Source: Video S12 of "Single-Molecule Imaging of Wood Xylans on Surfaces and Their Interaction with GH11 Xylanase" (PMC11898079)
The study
The authors use high-speed atomic force microscopy (HS-AFM) to image xylan extracted from birchwood and beechwood on two surfaces, bare mica (negatively charged) and mica treated with the aminosilane APTES (AP-mica, weakly cationic), and to test how a GH11 endoxylanase acts on it.

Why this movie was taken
It is a no-enzyme control. Beechwood xylan on AP-mica is scanned in tapping mode in 100 mM sodium phosphate buffer, pH 6, with no xylanase added. There are no cells and no fluorescent markers: colour is height, from black (0 nm) to white (about 13 nm). The paper calls the raised objects on AP-mica xylan assemblies. Single panel, field about 150 x 150 nm, axes in nm. The printed clock runs from 0 to 110 s. The scanning tip can itself disturb or distort the sample.

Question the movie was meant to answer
What, if anything, happens to the xylan assemblies during repeated scanning when no enzyme is present?

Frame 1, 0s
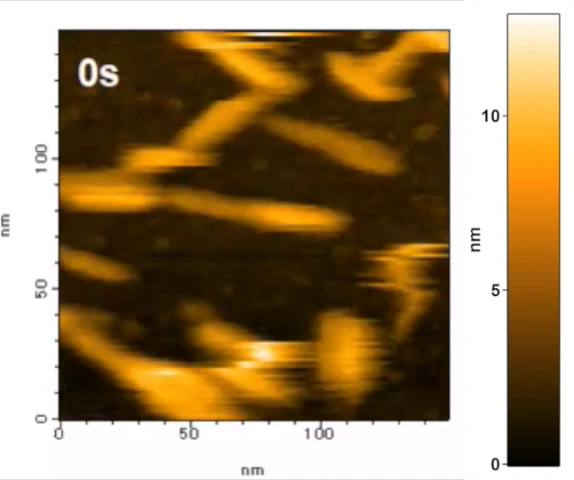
Beechwood xylan lies here as rod-like assemblies on a weakly cationic surface, with no enzyme present. Hardwood xylan is known to have a β-1,4-linked xylose backbone with occasional 4-O-methylglucuronic acid side groups. At pH 6 these acids are mostly ionised, so charge attraction probably helps hold the xylan on AP-mica, while sparsely substituted stretches can pack against one another through hydrogen bonding and hydrophobic contact. In wood, xylan coats cellulose and links it to lignin; GH11 xylanase cuts the backbone internally. Without that enzyme, the control asks whether buffer, time and the tapping tip alone can move, erode or break the assemblies.

At 0 s the assemblies are largely elongated, many 30–70 nm long, and stand roughly 6–9 nm on the height scale. A single xylan chain is under 1 nm thick, so each must contain many chains, though tip width exaggerates their breadth. Several meet end to end or overlap, and the tallest point, near 13 nm, sits where assemblies crowd together, probably stacked. Most have smooth outlines, suggesting firm attachment, but a few are streaked along the scan lines, so those parts may be loosely held and shifting under the tip. One frame cannot yet show whether any assembly is changing.

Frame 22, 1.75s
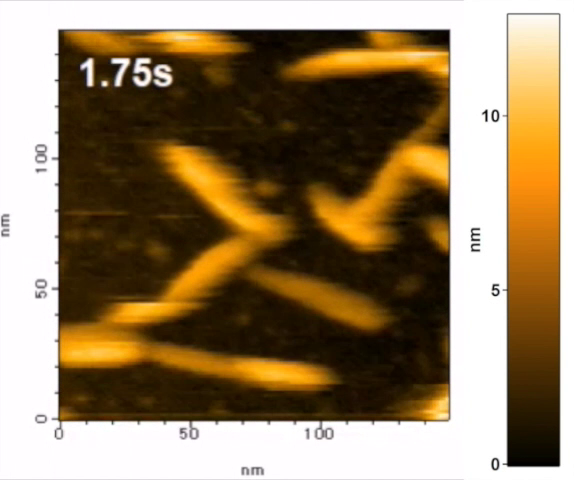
The xylan assemblies keep their lengths, heights and junctions over these 1.75 s, with no visible erosion or breakage. The whole group shifts together by about 60 nm, mostly within the first 0.5 s, which means the scanned area moved (offset or drift) rather than the xylan sliding. The crowded, tallest assemblies therefore left view and were not lost. The long rod of about 70 nm and the two assemblies meeting at an angle keep their relative positions, as expected if many chain-to-surface and chain-to-chain contacts share the load.

One part behaves differently. Next to the bent assembly, a segment appears as broken streaks that change from scan to scan until 1.5 s, then resolves as a thin, continuous arm at 1.75 s. It is probably a loosely held bundle, swept by the tip or by thermal motion and now temporarily settled on the surface. This supports the earlier idea that streaking marks weak attachment, but one clear scan does not show lasting binding.

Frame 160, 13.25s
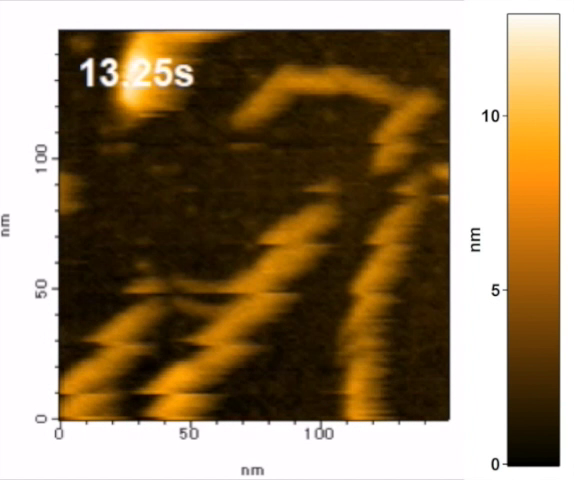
The xylan shows its first local rearrangement without enzyme. A tall hooked assembly, about 12 nm high, keeps its shape from 6 to 6.5 s. At 6.75 s its free limb breaks into streaks, and by 7–7.25 s the limb's place is bare and a thin line reaches sideways from the bend instead. The rods on the same scan lines stay whole and in place, so window motion cannot explain this. The tip probably swept aside a limb held mainly near its bend, although spontaneous release is possible; swinging and breakage cannot be told apart, because the assembly then mostly leaves view. This supports the earlier reading that streaking can mark loose attachment.

The other assemblies persist as intact rods, but the scan window keeps moving, so each set is tested for only about 2–4 s. The long rod with a thin side branch, later a triangle of meeting rods, and finally the arched assembly beside a short rod keep their junctions, probably through many chain-to-chain and chain-to-surface contacts. The lower rods now in view are different material, so their roughly 5–7 nm height does not show erosion.

At 13.25 s, separate rods are stepped along the same scan lines, which points to window motion rather than breakage. A faint, low link between two rods, already visible from 12.25 s, is probably a minor bundle bridging them.

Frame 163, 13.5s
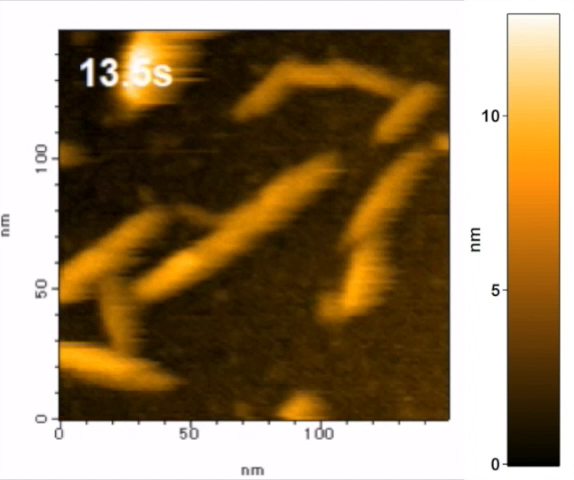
The xylan rods are intact, and the apparent cuts at 13.25 s are gone: the long assembly is now one unbroken rod of about 90 nm, and the short rod under the arch is a single piece. Polymer bundles would be unlikely to break and realign so exactly within 0.25 s, so this confirms that the steps came from the window moving during the scan.

The faint link, split into two copies by that motion, returns as one low strand in the place it held between the two rods from 12.25 to 13 s. Its persistence makes a real minor bundle likely, probably a few chains shared between assemblies, although its contact with the shorter rod stays faint. A second, thicker bundle joins that shorter rod to another assembly, but it has only just come into view and did not form here. Ragged edges fall mainly on the same side of several rods, so they probably reflect tip tracking more than loose chains. The end of the long rod nearest the thicker bundle stands about 2 nm above the rod's middle, probably because extra chains are stacked there.

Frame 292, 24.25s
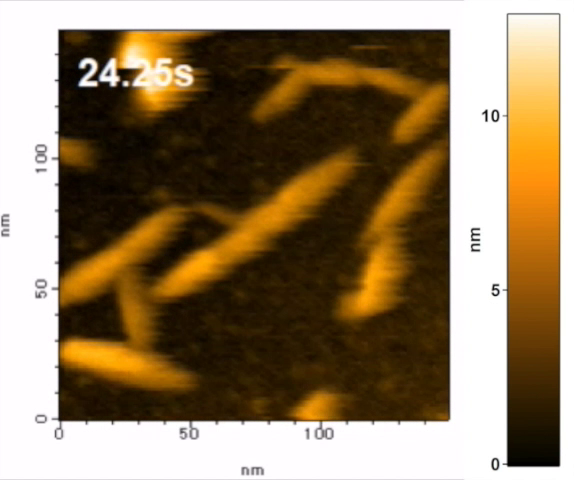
The xylan network withstands its longest uninterrupted test so far: about 11 s of repeated scanning on the same rods, with no visible breakage, erosion or detachment. The long rod keeps its roughly 90 nm length, and the arch and branched junctions keep their geometry. The whole group drifts together by only about 8 nm, so the window, not the xylan, is moving. Without enzyme to cut the backbones, the many cooperative contacts proposed earlier apparently hold against buffer and tip.

The low strand between the two rods also persists and now reaches the shorter rod more clearly, strengthening the case for a real minor bundle. Its survival suggests that even thin material is anchored, probably along the surface as well as at both ends.

The tallest assembly has changing, streaked edges, reflecting either poor tip tracking over its height or loose chains. Its step at 24.25 s is not convincing breakage, because the arch is displaced at the same scan line.

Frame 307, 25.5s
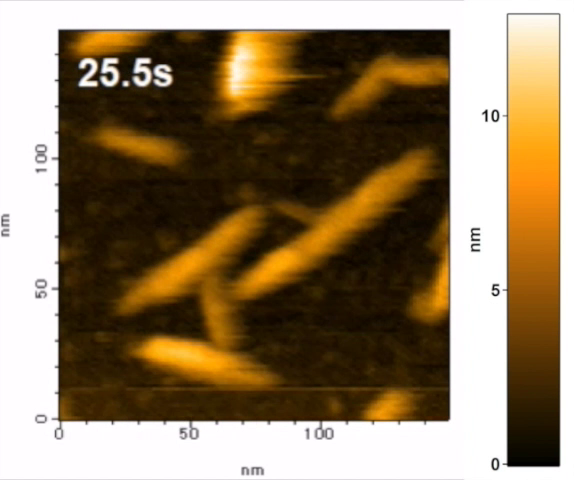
The xylan network again survives intact, this time through a return visit: the scanned area moves about 65–70 nm to one side by 24.75 s, then comes back and overshoots, ending about 30 nm from its starting position by 25.5 s. The long rod returns at roughly 95 nm, close to its earlier length within measurement error, with the same junctions beside it. Because all the xylan shares this movement, the temporary steps in the rods reflect window motion, not chain scission. The shorter rod, now wholly in view, is a single piece about 70 nm long.

The low strand persists, but its contact with the shorter rod is again faint, so anchoring at that end remains uncertain.

The excursion also brings back the tall, branched cluster seen at 11–12 s. Its crowded part ends abruptly along one scan line at 24.75 s, although neighbouring rods are unstepped, but it ended in the same way on the earlier visit. The edge is therefore not fresh damage: loose chains may shift there repeatedly under the tip, or the tip may keep losing track of the height.

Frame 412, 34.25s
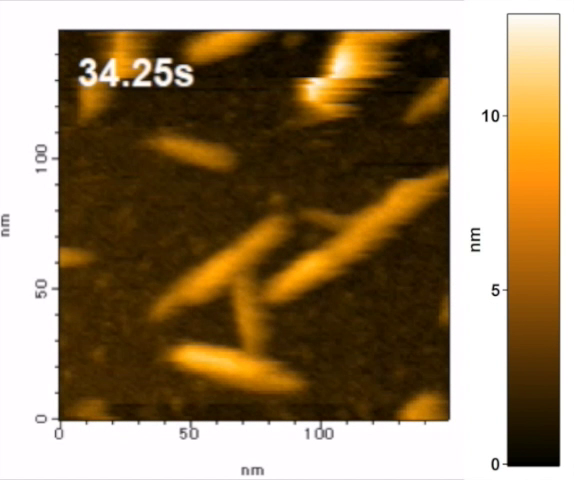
The xylan network again resists the tip and buffer, with no visible breakage, erosion or detachment during nearly 9 s on the same rods. After about 10 nm of shared drift, mostly by 28.5 s, the assemblies stay almost in place until 32.75 s and keep their outlines and junctions. The thicker bundle still joins the shorter rod to the assembly below it, so that contact withstands repeated tapping.

The low strand remains attached to the long rod. Its curvature varies slightly and its far end approaches the shorter rod without a consistently clear join. A few chains may flex between better-held points, but the changes are close to scan noise.

At 34.25 s the tallest assembly looks cut in two, but neighbouring rods are displaced at the same scan line, so the window moved mid-scan. Its ragged edge spreads and retracts without progressive loss, fitting poor tip tracking or loose chains that are swept aside and return.

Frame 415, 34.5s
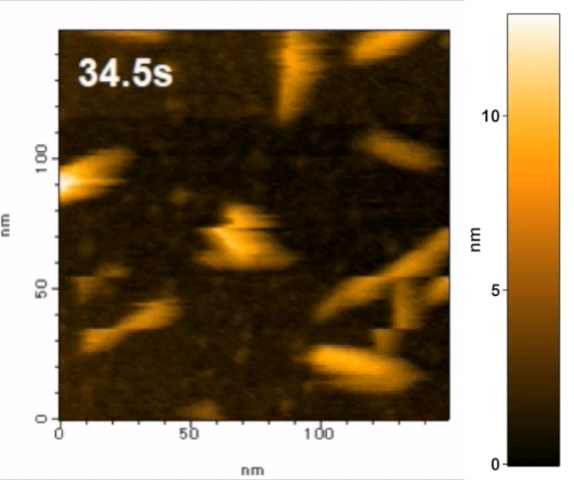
The xylan network stays intact while the scanned area jumps sideways to partly new material. The familiar assemblies (the oblique rod beside the tallest assembly, the short tilted rod, the shorter branched rod and the assembly beneath) all move the same way, by about 50 nm at the bottom and nearly 80 nm at the top. That gradient suggests the window was still moving during the scan, and the step in the tallest assembly at 34.25 s was probably the start of this move.

The thicker bundle now looks broken, but an unrelated rod on the far side is offset at the same scan line, so its chains have probably not parted. The arch, the tallest assembly, the low strand and most of the long rod have left view, not dissolved.

The tip glimpsed earlier at the edge belongs to a compact, ragged cluster. Its cut has no neighbouring rod to compare with, so window motion, poor tip tracking and shifting chains all remain possible.

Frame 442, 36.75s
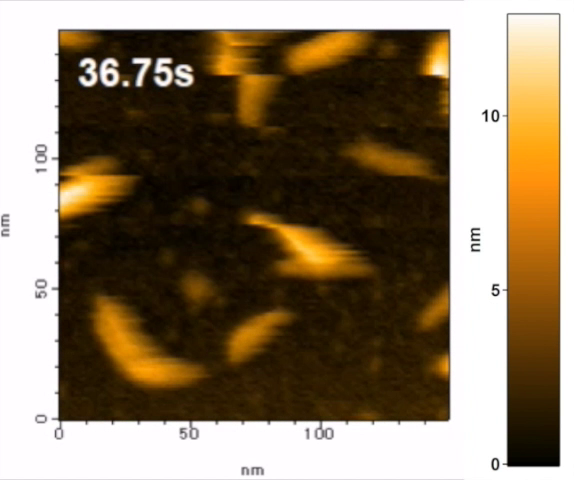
The xylan assemblies stay intact once the scanned area settles, with no visible erosion, splitting or detachment from 34.75 to 36.25 s apart from a few nanometres of shared drift. The compact cluster that looked cut at 34.5 s is whole from the next scan, with the same high ridge and broader base each time, so window motion is now the best explanation for that cut. A curved assembly brought into view beside a small rod keeps its bend, and a low patch only about 3 nm high also stays put. That patch may be a few coiled xylan chains, suggesting that even small deposits adhere without neighbours to hold them.

By 36.75 s the window is moving again: the lowest assemblies barely shift, while those near the upper edge shift by 25–40 nm. The cluster's thin new tip and the step in the ragged upright rod therefore probably reflect this motion, not chains being pulled out or cut. The tall material entering at the far upper corner may be the earlier tallest assembly returning.

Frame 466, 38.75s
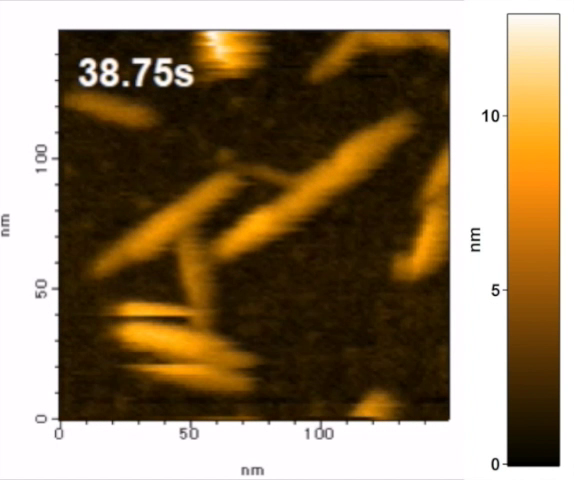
The xylan network has survived its time out of view. As the scanned area moves back, the long rod (about 90 nm), the shorter rod and the low strand between them return by 38 s with the same arrangement. The thicker bundle is again unbroken, so its apparent break at 34.5 s was motion during the scan. The tallest assembly also returns near full height with its ragged edge, so loose chains or poor tip tracking have not led to visible loss.

The low strand stays fixed to the long rod and reaches toward the shorter rod's end, but that contact still varies between faint and absent.

At 38.75 s the assembly beneath the thicker bundle appears as three stacked slices, although it was one piece at 38.5 s. The rods above have just shifted together by about 20–25 nm, so the tip probably rescanned parts of it as the window moved. No other rod crosses those lines to test this, so real splitting is unlikely but not yet excluded.

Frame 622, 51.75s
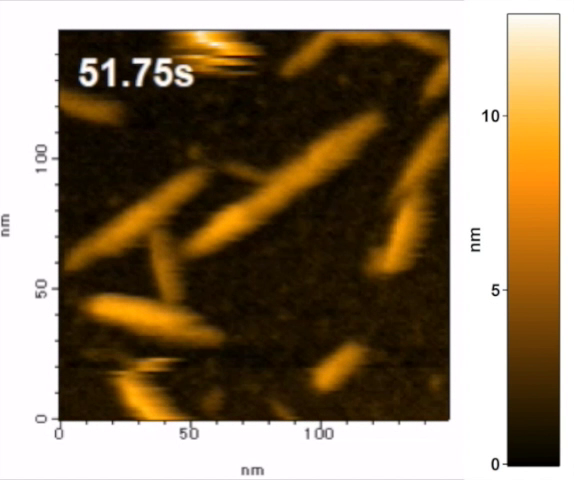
The xylan shows a second local rearrangement without enzyme, after that of the hooked assembly. The assembly at the lower edge, a broad clump with a sideways arm until 49.5 s, is caught as a streaked mass beside the assembly above at 49.75 s. By 50 s it is a narrower rod about 15–20 nm to one side of the clump's centre, leaning the other way. It holds that position to 51.75 s, with mainly its free end streaked over previously bare surface. The short rod on the same scan lines stays whole and the network keeps its geometry, so window motion cannot explain this. The tip probably pushed or pivoted a weakly anchored bundle, although spontaneous release is possible. Much of the assembly lies out of view, so rotation cannot be separated from breakage. A low patch where the arm lay may be chains left behind or material it had covered.

Elsewhere, the rods share only about 10 nm of slow drift and the low strand persists. The assembly sliced at 38.75 s is whole by 39 s, so that apparent split was motion during the scan. The tallest assembly's edge remains ragged, without clear loss.

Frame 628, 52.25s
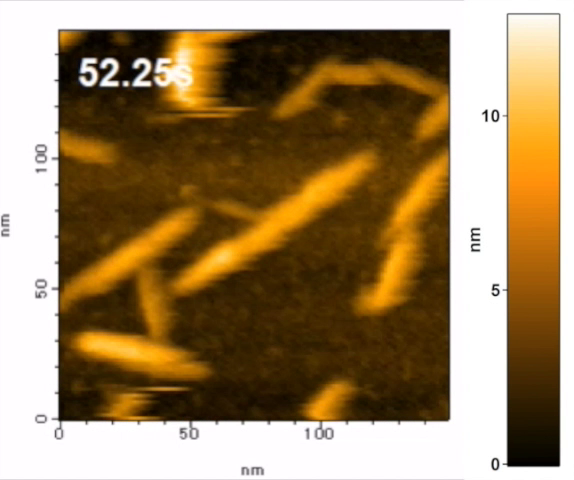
The lower-edge xylan assembly keeps the place it took in its rearrangement, and the rest of the network holds. At 52 s it keeps its new lean, and the streaked pieces beside its upper end have become a more continuous rod. At 52.25 s the part still in view is short and ragged, with a streak just above it, but it sits within about 2–3 nm of its former place relative to the network. So its free end is probably still being swept by the tip while the rest stays anchored. Most of the assembly is leaving view, so neither its lean nor any chain loss can be judged.

The long rod remains about 90 nm, and the low strand and thicker bundle persist through about 15 nm of shared drift. The apparent rise at 52 s lifts bare surface and xylan together in bands, then mostly recedes, so it reflects a height-baseline disturbance rather than xylan swelling or new adsorption. The tallest assembly stays streaked at its edges, without demonstrable loss.

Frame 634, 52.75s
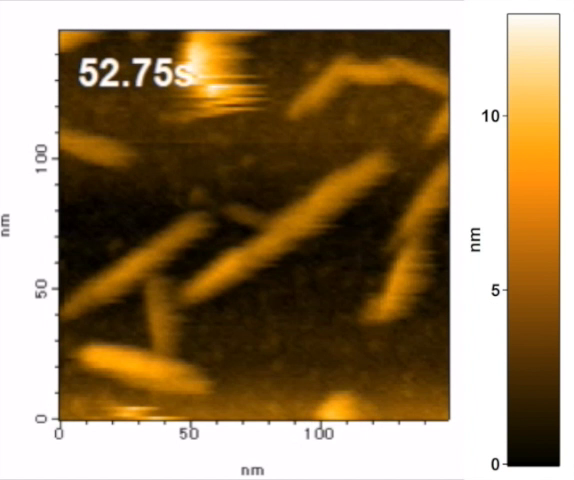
The xylan network remains intact; its apparent thinning is not material loss. The long rod and its neighbours look roughly 2 nm lower in the middle of the field, but the bare surface beside them drops by a similar amount, after both had risen at 52.5 s. So the height-baseline disturbance has not settled, and the rods' relief above the surface is roughly unchanged. The low strand stays on the long rod, and the thicker bundle still bridges its two assemblies while everything drifts together by about 4 nm.

The tallest assembly remains the exception: its lower end still spreads into uneven streaks that differ from one scan line to the next, while the arch stays smooth on those lines. Window motion therefore cannot explain the streaks; chains swept by the tip or poor tracking over a steep edge still could. Only streaks of the rearranged lower-edge assembly remain in view, so whether it has settled or lost chains cannot be judged.

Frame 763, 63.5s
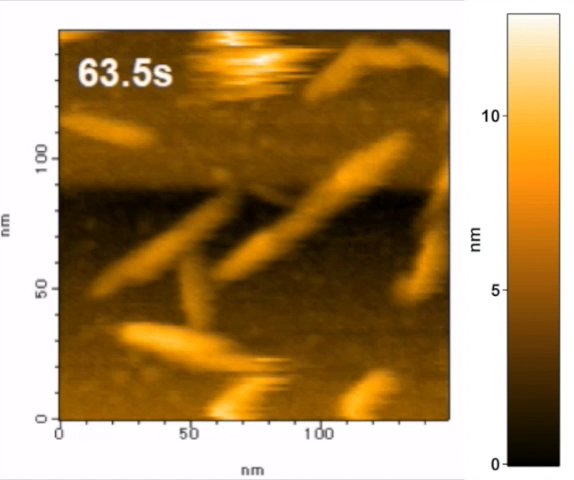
The lower-edge xylan assembly becomes strongly mobile, and it swings rather than being swept away. As drift brings it back into view, it forms a continuous rod that holds one lean from 54 to 59.5 s, with mainly its free end streaked. At 59.75 s a streak runs from that end to the assembly above. From 60 s the visible part itself jumps, alternating from scan to scan between places about 10 nm and 20 nm to one side of its former site, and at 63.5 s it leans the opposite way, toward the short rod. The short rod on the same scan lines keeps its angle, so window motion cannot explain this. Probably a bundle held beyond the view is flipped by the tip or thermal motion between temporary contacts. Its hidden base still leaves rotation versus breakage unresolved.

In several scans between 59.75 and 63.5 s the near end of the assembly above looks longer and streaked. The swinging chains may touch it repeatedly there, but no contact lasts.

The other rods and thicker bundle persist through modest shared drift. The low strand nearly spans to the shorter rod around 58 s. The tallest assembly's streaks spread widely at 63.5 s, but the height-baseline disturbance has returned, so poorer tip tracking could contribute.

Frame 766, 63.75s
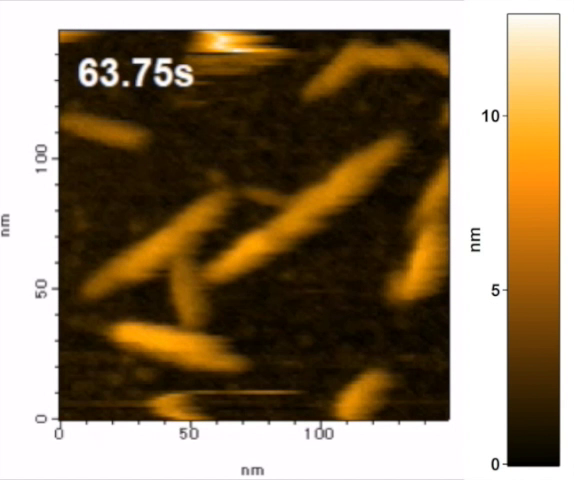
The lower-edge xylan assembly has swung again, within one 0.25 s scan. It leaned toward the neighbouring short rod at 63.5 s; now a shorter stub leans the opposite way, with its base about 15 nm over. Shared drift is only 3–4 nm and the short rod beside it keeps its angle, so the bundle itself moved, probably about a contact beyond the view. A thin streak on bare surface above it may be the free end caught in passing, or a brief tip-tracking error. The shorter visible part does not establish chain loss.

The assembly above has lost its streaked extension and ends cleanly, so any contact with the swinging chains was brief, and no lasting binding resulted.

The height baseline has dropped back, and the intact rods stand out as before. The tallest assembly does not recover: its lower edge has pulled back by about 10–15 nm, leaving only faint streaks where a tall ridge stood until 63.25 s, while the arch on the same scan lines is unchanged. Neither drift nor the baseline explains that, so chains there have probably been pushed out of place, though one scan cannot show whether they are lost. The low strand persists and nearly reaches the shorter rod.

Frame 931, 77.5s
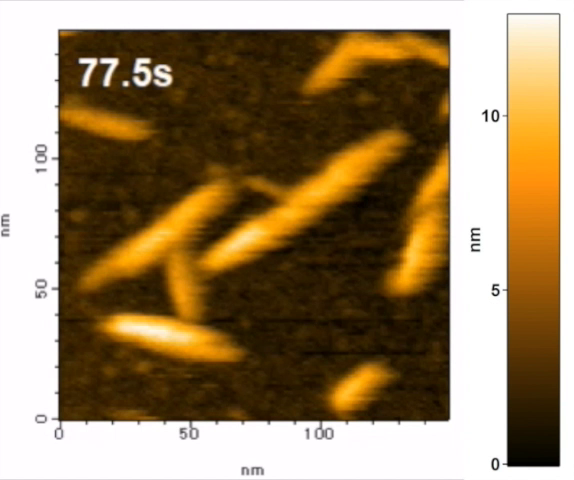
Two weakly held xylan assemblies have left their places without any enzyme, while the well-anchored network stays intact. The tallest assembly goes first: what is in view of it shrinks to a streaked remnant by 65 s, streaks reach the arch from 67.25 s, and by 71 s no trace is in view. The lower-edge assembly lies in one place from about 65 to 72 s with mainly its free end streaked, is thrown 15–30 nm aside between 72.25 and 73 s, is back at 73.25 s, and by 74 s its site is bare except for faint low traces at the edge. Shared drift is only a few nanometres and the short rod beside it stays in view, so drift cannot explain either loss. The remaining contacts probably gave way and the tip swept the bundles off, but whether they detached whole or broke is unknown.

The arch, long rod, thicker bundle and low strand survive. Every rod stands about a quarter higher above the surface from one scan to the next, between 66.5 and 66.75 s, while bare surface rises only about 0.5 nm and the long rod's width at half height hardly changes. So sudden a step on all rods at once probably reflects gentler tapping or an altered tip rather than xylan growth.

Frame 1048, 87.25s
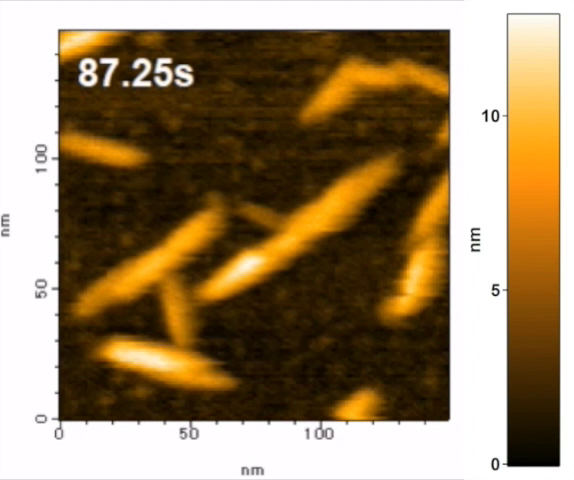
The remaining xylan network holds for another 10 s without enzyme, and no further assembly is visibly lost. The long rod stays near 90 nm, and the thicker bundle still joins its two neighbours. The whole network drifts together by 10–12 nm, mostly after 82.25 s, so the short rod at the lower edge is leaving view, not eroding. The tall oblique rod entering beyond the far corner was last seen before 39 s and is being uncovered again, not newly adsorbed.

The low strand keeps its place on the long rod. The faint ridge between its tip and the shorter rod stays about 1.3–1.5 nm high throughout, so no making or breaking of that contact is resolved.

The raised end of the long rod still stands about 2 nm above the rod's middle, much as it did at 13.5 s, and gains perhaps another 0.5 nm from about 83 s. A little loosened xylan could have settled there, but no arrival is visible, and so small a gain may come from a change in tip response. The rod below the arch shows a notched foot only at 87.25 s, too brief to call a rearrangement.

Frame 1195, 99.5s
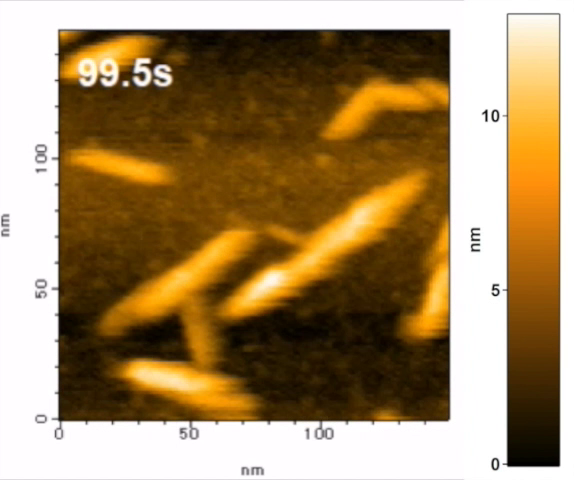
The remaining xylan network holds for another 12 s without enzyme, with no visible breakage, erosion or detachment. The long rod stays about 90 nm, and the thicker bundle still joins its two neighbours. The assemblies barely move until 97.5 s, then shift together by about 7 nm. This uncovers more of the tall oblique rod at the far corner, and also the rest of the tallest assembly's former site, including the place of its side arm. That surface is bare, so the whole assembly has left. After the two losses before 77.5 s, no further assembly has visibly come free, so the tip may already have cleared the weakest material here.

The long rod's raised end stays at the same place along the rod in every scan, as it has since the rod was first followed, so it is probably extra xylan stacked there from the start. The low strand still stops just short of the shorter rod, with only faint material between. The notched foot near the arch does not persist, so it was not a lasting rearrangement.

At 99.5 s, bare surface rises with the rods across mid-field, so their extra height reflects a baseline disturbance, not xylan growth.

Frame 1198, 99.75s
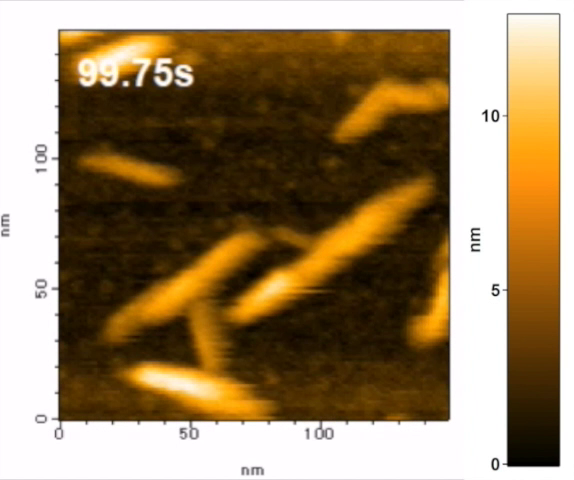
The xylan network does not visibly change over this 0.25 s; its apparent thinning comes from the height baseline. The long rod's middle and the short rod below the corner assembly look about 2 nm lower, but the bare surface between them drops by a similar amount, so no chains need have been lost. Where the surface rises instead, toward the upper and lower edges, the xylan there looks taller too. The assemblies share only about 3–5 nm of drift and keep their lengths and junctions.

The long rod's raised end still stands about 2 nm above the rod's middle now that the baseline has fallen, as it did when the rod was first followed, so it is a real and lasting local thickening, probably chains stacked there before scanning began. The low strand stays attached to the long rod, with only faint material toward the shorter rod. Fine fringes along one side of the long rod and the thicker bundle probably reflect tip tracking, since neither has moved or broken.

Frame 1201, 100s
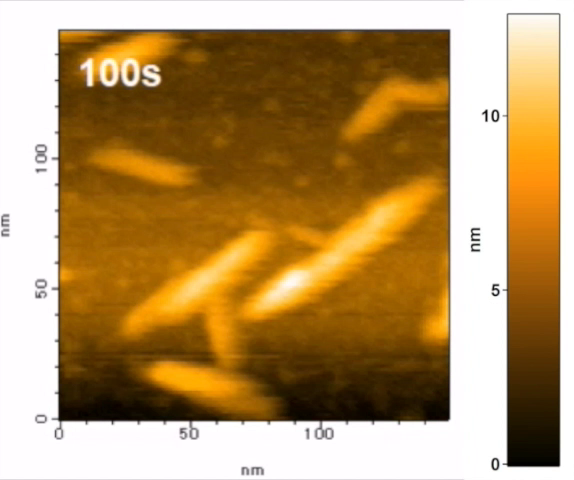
The xylan network remains intact, and its uneven brightening and dimming are not mass gain or loss. The long rod and shorter rod look about 2 nm taller, but the bare surface between them rises at least as much. Toward the lower edge the surface falls instead, and the assembly beneath the thicker bundle falls with it. That assembly may have dropped slightly more than its surroundings, but its outline and length are unchanged, so one scan during a baseline swing cannot show chain loss.

All the assemblies drift together by about 5–8 nm, which carries the rod at the far edge partly out of view. The long rod stays near 90 nm with its raised end still in place, and the low strand remains attached to it. The thicker bundle still joins both neighbours, and its fringes have largely smoothed, supporting tip tracking over fraying chains.

